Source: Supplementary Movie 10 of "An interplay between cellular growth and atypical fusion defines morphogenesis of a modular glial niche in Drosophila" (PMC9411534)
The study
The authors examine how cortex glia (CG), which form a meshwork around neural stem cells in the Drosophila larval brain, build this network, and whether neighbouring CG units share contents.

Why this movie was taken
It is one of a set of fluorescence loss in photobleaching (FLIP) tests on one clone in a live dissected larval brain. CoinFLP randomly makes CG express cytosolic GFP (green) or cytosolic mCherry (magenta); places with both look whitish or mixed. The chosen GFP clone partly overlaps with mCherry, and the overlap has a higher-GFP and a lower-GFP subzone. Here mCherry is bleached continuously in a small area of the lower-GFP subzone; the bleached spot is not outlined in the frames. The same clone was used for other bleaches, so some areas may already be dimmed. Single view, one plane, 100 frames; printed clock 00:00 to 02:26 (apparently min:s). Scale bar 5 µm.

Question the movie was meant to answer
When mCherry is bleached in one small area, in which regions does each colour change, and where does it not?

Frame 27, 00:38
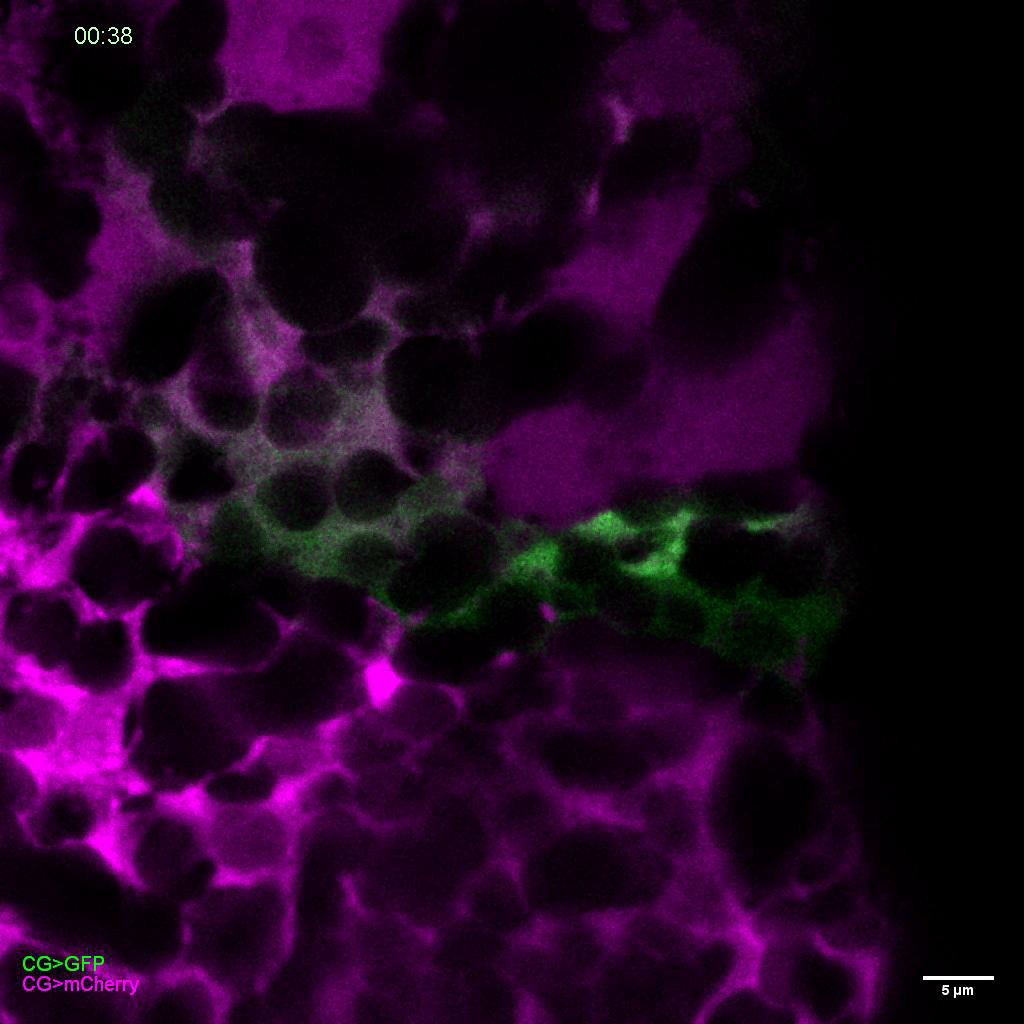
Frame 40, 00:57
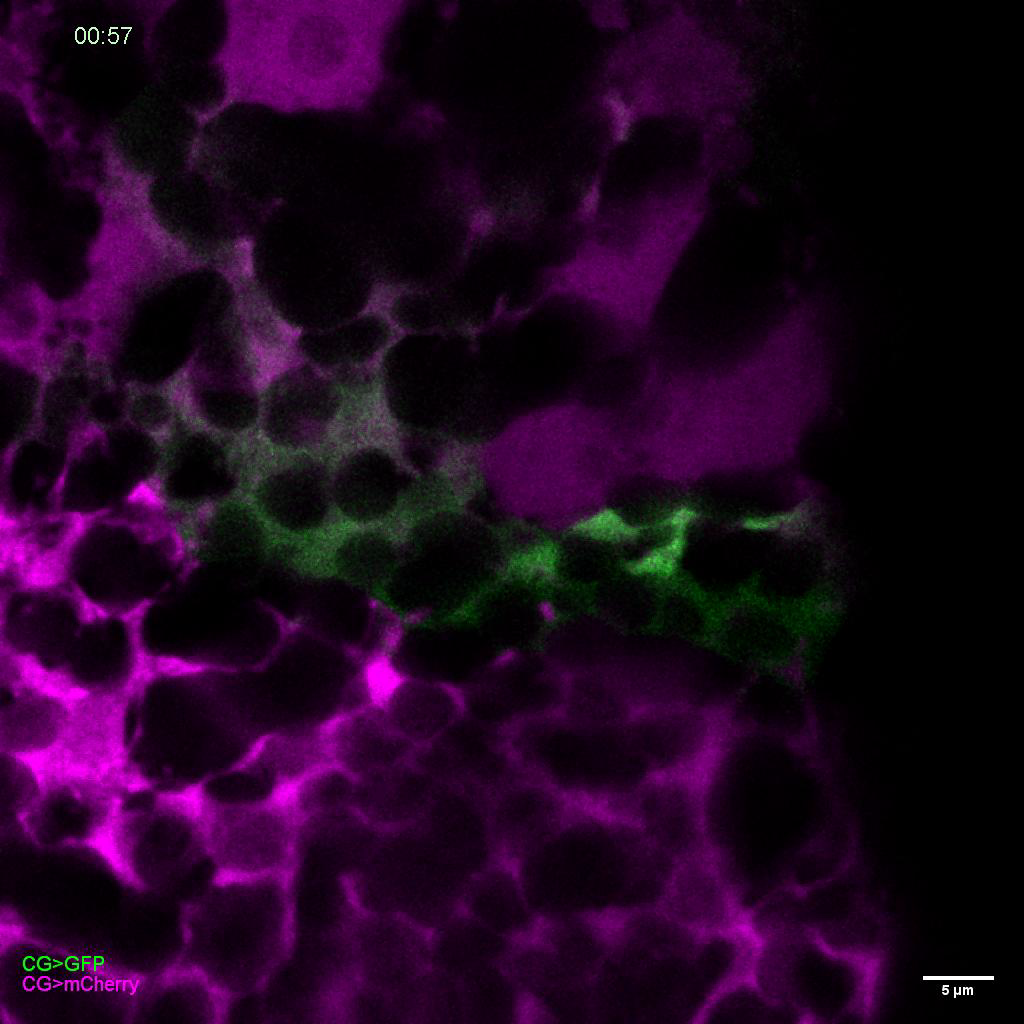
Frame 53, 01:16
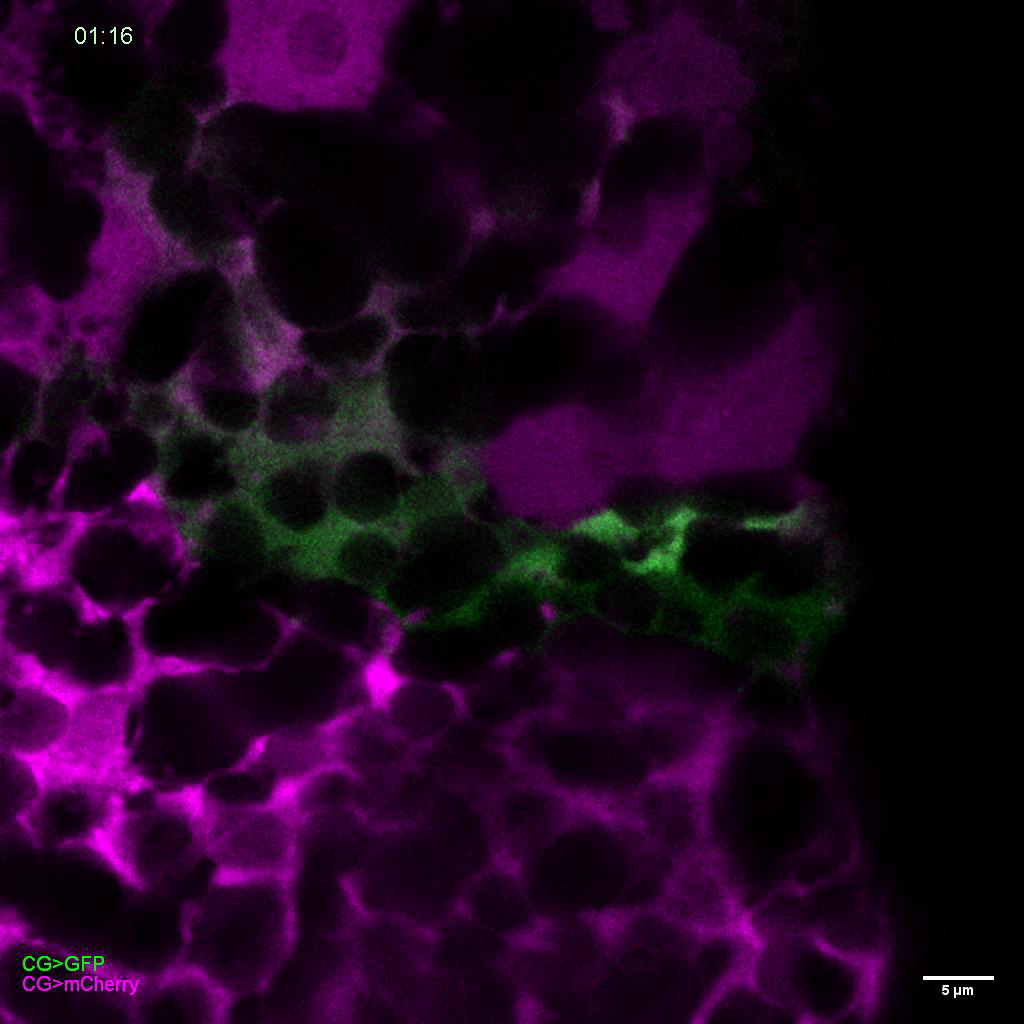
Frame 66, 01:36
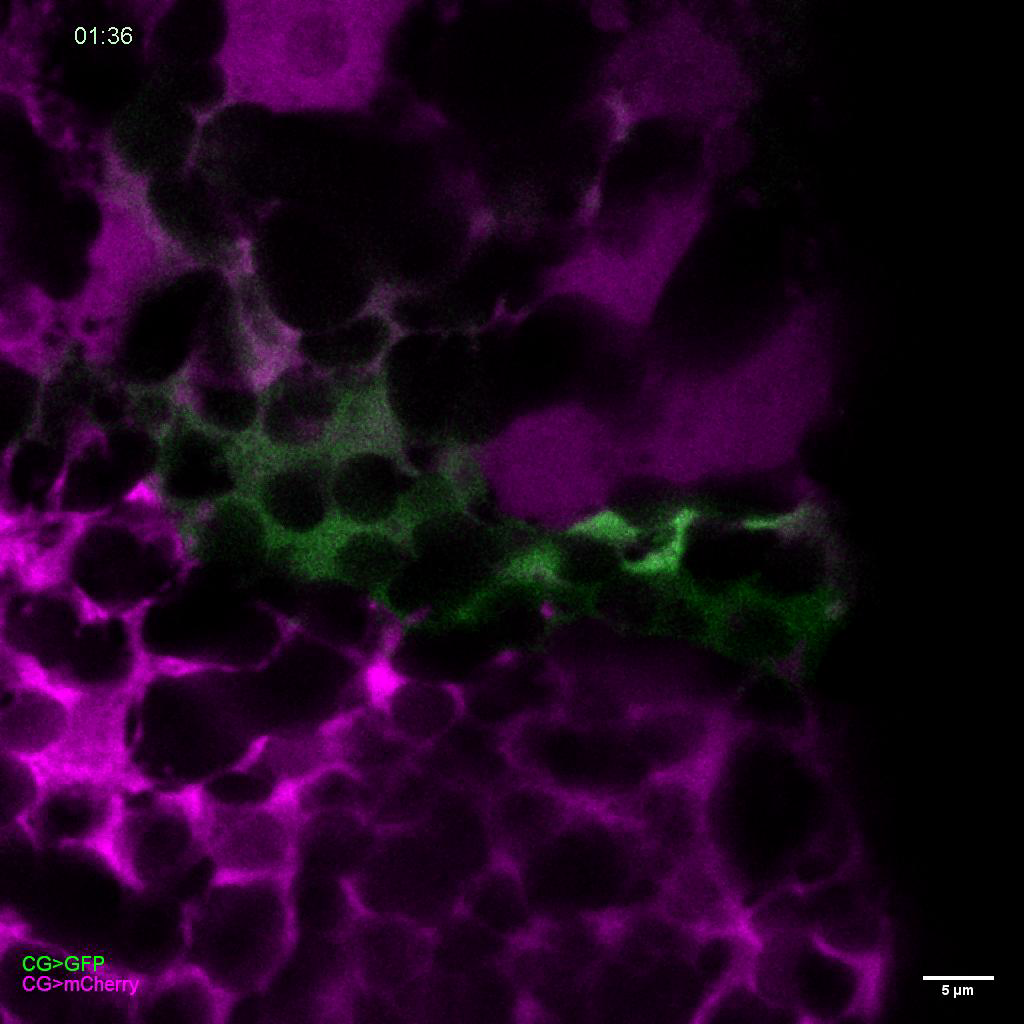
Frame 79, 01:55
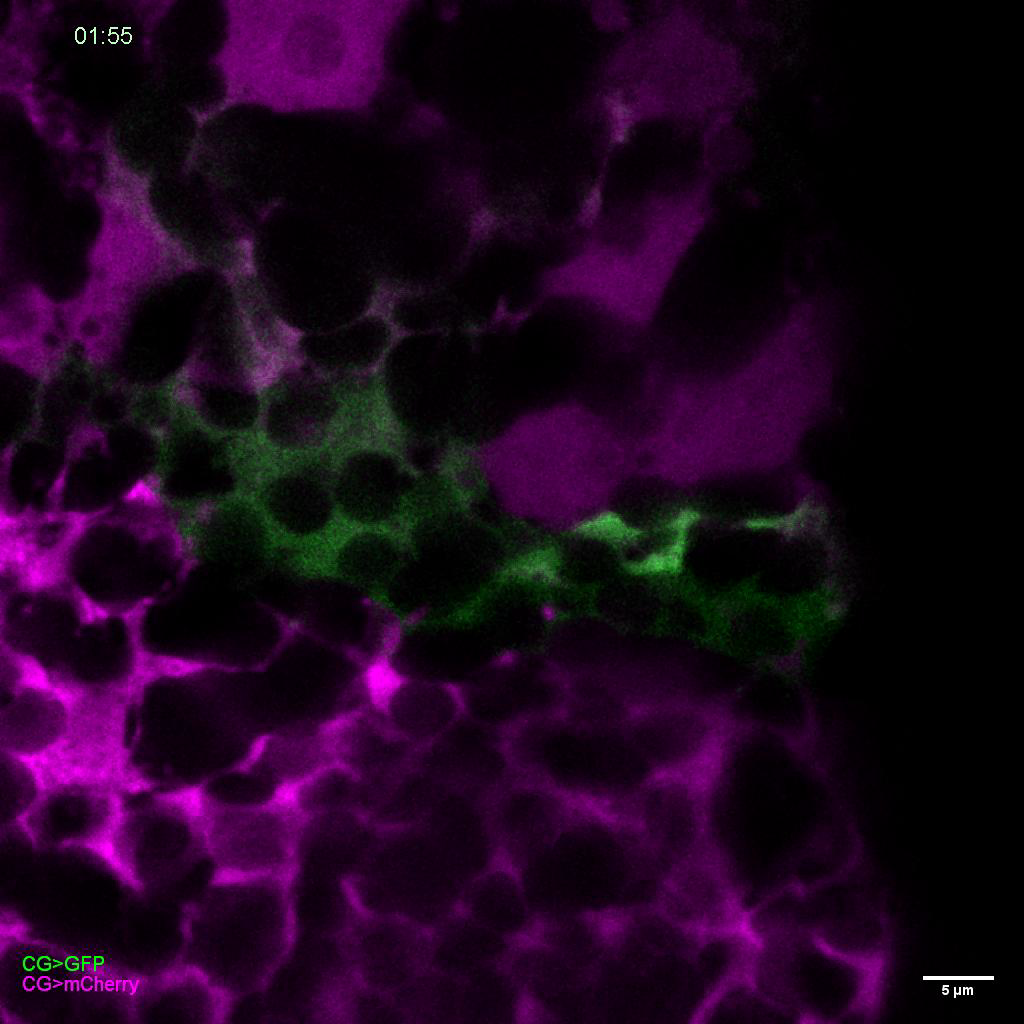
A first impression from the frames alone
Drainage follows compartments rather than distance: a retained mCherry reserve sits beside an equally distant, drained lobe. Seen: the cone stays mixed to the end, while the mesh lobe beside it, at a similar straight-line distance from the depleted border, turns GFP-dominant. The far-flank cytoplasm also dims although it lies farther away in the plane. Established: free cytosolic protein would even out over such distances in seconds if the paths were open. Inference: the overlap may contain a third, weakly coupled subcompartment, separated by a narrow neck, a small fusion pore or a partial membrane, rather than one well-mixed pool. The cone also has GFP, so incomplete or size-limited fusion within one double-labelled territory is possible. A separate mCherry-rich glial process stacked over GFP cytoplasm would look similar.

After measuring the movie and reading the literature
Slow-draining corners inside one shared glial territory
In one clone of one fly larval brain, continuously destroying dye at one spot empties most of a shared glial territory, including parts farther away, but a cone-shaped corner keeps over half of its dye behind a step about 2 µm wide, and a second test with the other colour shows the same slow corner.

What cannot be tested comes first: there is one clone in one brain, one imaging plane, no membrane marker and no bleach inside the cone. The claim is limited to this clone.

Cortex glia form a mesh around neural stem cells in the fly larval brain, and neighbouring units can partly fuse. Movie 10 destroys mCherry at one spot of a territory containing mCherry and GFP. An open pool should drain together.

It does not. The mesh lobes lose 81-82% of mCherry, the left arm 68%, the cone only 41%, while cone GFP changes by 2%. The GFP-bearing far flank, about 21 µm from the bleach box against 14 µm for the cone, loses 55%. The first reader's 'similar distance' is loose, because the lobe body is nearer. Compared by path through visible cytoplasm, the lobe top is slightly farther than the cone yet retains 18% against 59%. The colour ratio falls more than two-fold over about 2 µm at the base of the cone and shows no gradient inside it.

In Movie 11 GFP is bleached in the same territory and the cone again lags: 34% lost, against 76-79% in left arm and lobes. This argues strongly against an mCherry-only process lying on top. In Movie 9, bleached elsewhere, the cone loses nothing. So the cone is held back in 2 of 2 bleaches of this zone and 0 of 1 controls.

Three results weaken the 'third compartment' reading. A small pocket above the lobe is also retained (50% and 41% lost), so the cone is not unique, and both pieces lie at the edge of the mesh. A single-neck exchange model fits poorly, and with a free local loss the best Movie 10 fit needs no coupling to the mesh. A flat diffusion model under-predicts several pieces, including the left arm, so real 3D paths must be narrower than the plane suggests.

Seen, then, is uneven drainage with a step. Inferred is a constricted path. Untested is its nature: thin sheet, division-derived bridge, fusion pore, partial membrane, or a sealed unit overlapping in depth. The source paper shows that protein crosses bridges within glial units, so an ordinary cause is available.

The paper reports the general principle of restricted compartments but averages this territory as one zone. The retained cone is visible in Fig. 6c, undiscussed, and the schematic shows uniform drainage. The nearest parallel outside is soluble mCherry held back at the axon initial segment. What is left as new is modest: one 'fused' zone is internally uneven.

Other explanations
1. Sealed double-labelled unit overlapping the drained mesh in depth (about 17%). For: kinetics do not require coupling; mixture plus slow bleaching fits almost as well as exchange plus reservoir (0.014 vs 0.011). Against: a pure mixture fits poorly (0.045, 0.056); the extra slow loss needed is not seen in Movie 9.
2. mCherry-only process stacked over GFP cytoplasm (about 4%). Against: cone GFP itself is retained in Movie 11, 34% vs 79% lost.
3. Smooth fall with distance (about 5%). For: retained pieces are peripheral; a longer true 3D path is untested. Against: step, flank, path-matched lobe top, no gradient inside the cone.
4. Focus drift or imaging bleaching (about 4%). Against: cone GFP 2%, mCherry1 9%, control -3%. For: upper cone lost 14-17% GFP in Movie 10; lobe top and right lobe changed shape strongly in Movie 9 (mCherry up 94% and 55%); cone mCherry fell 22% in Movie 11 although mCherry was not bleached.

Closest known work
PMC9411534 (source, opened): nearest. Same clone and the principle of restricted links between glial compartments; what is left is that this one zone is itself uneven.
PMC7366827 (opened): pixel-wise FLIP of soluble mCherry; protein that equilibrates over hours is held back over minutes at the axon initial segment. Same signature, different cell and barrier.
PMC7655102 (opened): cytoplasm sharing in Drosophila papillae; no retained subzone in passages read.
PMC10635556 (opened, passages): niche adhesion; nothing on this.
PMC3557157, PMC5780497, PMC3365919 (abstract only): FLIP mapping of hindered diffusion; narrow necks slow diffusion.

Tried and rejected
Size-selective fusion: no evidence; GFP and mCherry are of similar size (established) and both are held back. Lobe as an equal-distance match: rejected, it is nearer; left arm and lobe top used instead. One special reserve: narrowed, the pocket is also retained. Single-neck kinetics as proof of coupling: rejected. Cone-to-lobe automatic path: noisy at the neck, replaced by a vertical strip. Upper arm as a measured reservoir: not relied on, GFP there rose 21% in Movie 10. The eight searches gave no paper on subdomains inside fused cortex glia; limited search.

